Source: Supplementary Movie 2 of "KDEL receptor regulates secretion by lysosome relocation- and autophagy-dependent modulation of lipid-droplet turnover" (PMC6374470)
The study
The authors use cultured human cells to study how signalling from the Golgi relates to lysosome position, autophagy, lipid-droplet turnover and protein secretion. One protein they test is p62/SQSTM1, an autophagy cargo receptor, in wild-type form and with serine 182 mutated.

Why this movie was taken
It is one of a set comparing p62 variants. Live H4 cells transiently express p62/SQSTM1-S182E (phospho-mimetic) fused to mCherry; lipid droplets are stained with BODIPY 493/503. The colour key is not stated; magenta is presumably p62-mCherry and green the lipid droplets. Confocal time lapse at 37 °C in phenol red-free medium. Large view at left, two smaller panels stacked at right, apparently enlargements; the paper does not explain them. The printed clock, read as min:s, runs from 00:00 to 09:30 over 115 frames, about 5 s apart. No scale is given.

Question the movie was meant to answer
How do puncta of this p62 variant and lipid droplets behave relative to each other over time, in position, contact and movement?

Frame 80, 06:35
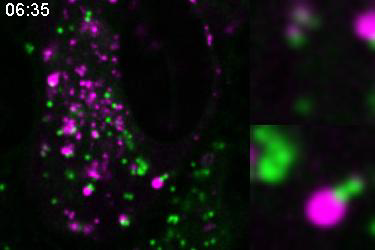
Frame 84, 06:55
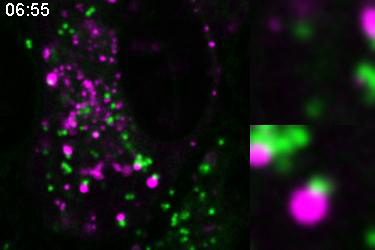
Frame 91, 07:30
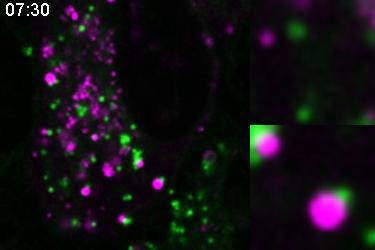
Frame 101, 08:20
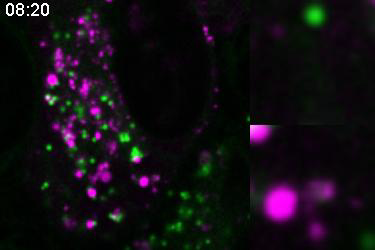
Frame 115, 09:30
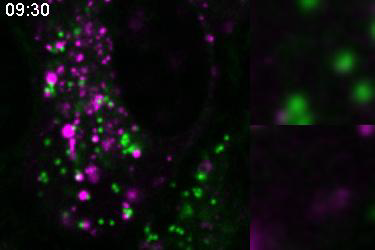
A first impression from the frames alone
A p62 cluster turns into a round body with a thin straight tail. At 08:20-08:40 the p62 signal is elongated and irregular. It tapers by 08:55, and by 09:10-09:30 it is a round head with a narrow tail. The tail lasts at least about 20 s, so it is not a single-frame scan artefact. Possible causes are material drawn along a filament, a tubule leaving a p62-bearing membrane, slow coalescence with a neck, or small bodies lined up on a microtubule. A thin neck that persists would be unexpected for a fast-relaxing liquid and would suggest a viscous or gel-like body, or pulling.

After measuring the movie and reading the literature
Round p62 body with a beaded tail
In one event at the end of one movie, a round p62 body with a thin tail does appear, but the main part of the tail is an older, separate p62 spot that then lengthens, and the cause of that lengthening is untested.

This is one event in one cell of one movie. The decisive tests (higher resolution, bleaching, microtubule and lysosome markers) cannot be run here, and the shape fit that could be run leans away from my preferred reading.

The shape is real. From about frame 106 to the end, some 45 s by the printed clock, a bright roundish head carries a narrow tail. It outlasts any scan artefact and drift is small.

The tail was not drawn out of the cluster. Its main part is a separate p62 punctum that can be followed back to frame 78, reaches its place by frame 93 and then stays within a few pixels; in the frames where it moves it is the only strong peak nearby. What is new is the head: another punctum arrives in frame 103, joins the material above, and the composite goes from aspect ratio 2.8 to about 1.1 in some 30 s, with signal about constant though saturated. A dip divides head and tail in all 15 frames from 101 to 115, sometimes shallow. A faint third piece is seen in frame 102, then absent, and back from frame 108. So small bodies lined up is the best of the reader's four causes, and the argument from a thin liquid neck weakens because the neck is an older body.

Some results go against a simple row of round beads. The main tail body grows from 6.4 by 5.6 px to 10.8 by 4.0 px at about constant intensity. It stays elongated for five frames; only one other such run of three or more frames was found in the movie. A rod fits better than round beads in 8 of 10 frames. Stretching, an extension of that body, or two unresolved puncta turning into line all remain open.

The paper adds context. S182E puncta recover slowest after bleaching (Supplementary Fig. 7) and mostly colocalise with Lysotracker (Fig. 7d), so these may be membrane-bounded or stiff, and droplet physics cannot be assumed. No tail, chain or fusion was found in its text, Fig. 7, Fig. 8 or Supplementary Figs 6 and 7.

The full sequence was not seen in the four other movies. Looser chains of touching p62 bodies appear in two, wild type and S182A, so nothing ties chains to S182E.

The nearest paper opened, PMC7782522, already describes moving, occasionally fusing, gel-like p62 bodies. What remains is one neighbour that stays separate and lengthens, once. Interest is low.

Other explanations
(a) Bead 1 is stretched or pulled after contact with the head: about 0.17. For: longer and thinner at constant intensity, five frames running; rod fit better. Against: its peak stays put; two unresolved puncta turning into line look the same.
(b) Tubule or membrane extension from a p62-bearing lysosome or autolysosome: about 0.12. For: the paper's Fig. 7d shows about 82% p62-S182E/Lysotracker colocalisation in HeLa cells; tubules of autolysosomes are known (PMC6697732). Against: the main tail piece existed before the head and did not grow out of it; the dip persists. An extension from bead 1 itself is not excluded.
(c) Persistent liquid neck: about 0.06. For: contact for more than 50 s without merging; FRAP shows S182E puncta recover slowest, about 0.4 at 280 s versus about 0.55 for wild type, as expected for stiffer or enclosed material. Against: the supposed neck is an older body, brighter than the junction.
(d) Artefact of scan, drift or compression: about 0.03. Against: lasts about 10 frames, neighbours undistorted.

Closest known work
Nearest: PMC7782522 (passages opened): p62 bodies are round, low-liquidity gels that move and occasionally fuse. Same: puncta meet and form a larger round body. Left as new: only that one adjacent body stays distinct and lengthens during this; one event.
PMC13270050 (passages opened): S403 phosphorylation gives smaller, gel-like p62 condensates. Different residue; no tail in passages read.
PMC12669770 (passages opened): p62 oligomers enwrap lipid droplets under ATG5 knockdown; static cryo-ET, no chain.
PMC6697732 (passages opened): autolysosome tubules, the known form of a true tail.
PMC6978347, PMC5830917 (not opened; abstracts): p62 filaments and clusters.

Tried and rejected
Bead-versus-rod fits: not decisive, lean to rod. LD-p62 anticorrelation: inconsistent sign, so a droplet-spacer claim is dropped. Tail detector: chance hits in crowded fields, so no rate comparison between variants. Tail width: unresolved. Droplet-physics reading of S182E: puncta largely colocalise with Lysotracker in the paper, so membrane-bounded bodies cannot be set aside. First script failed on an import, rerun as a check.

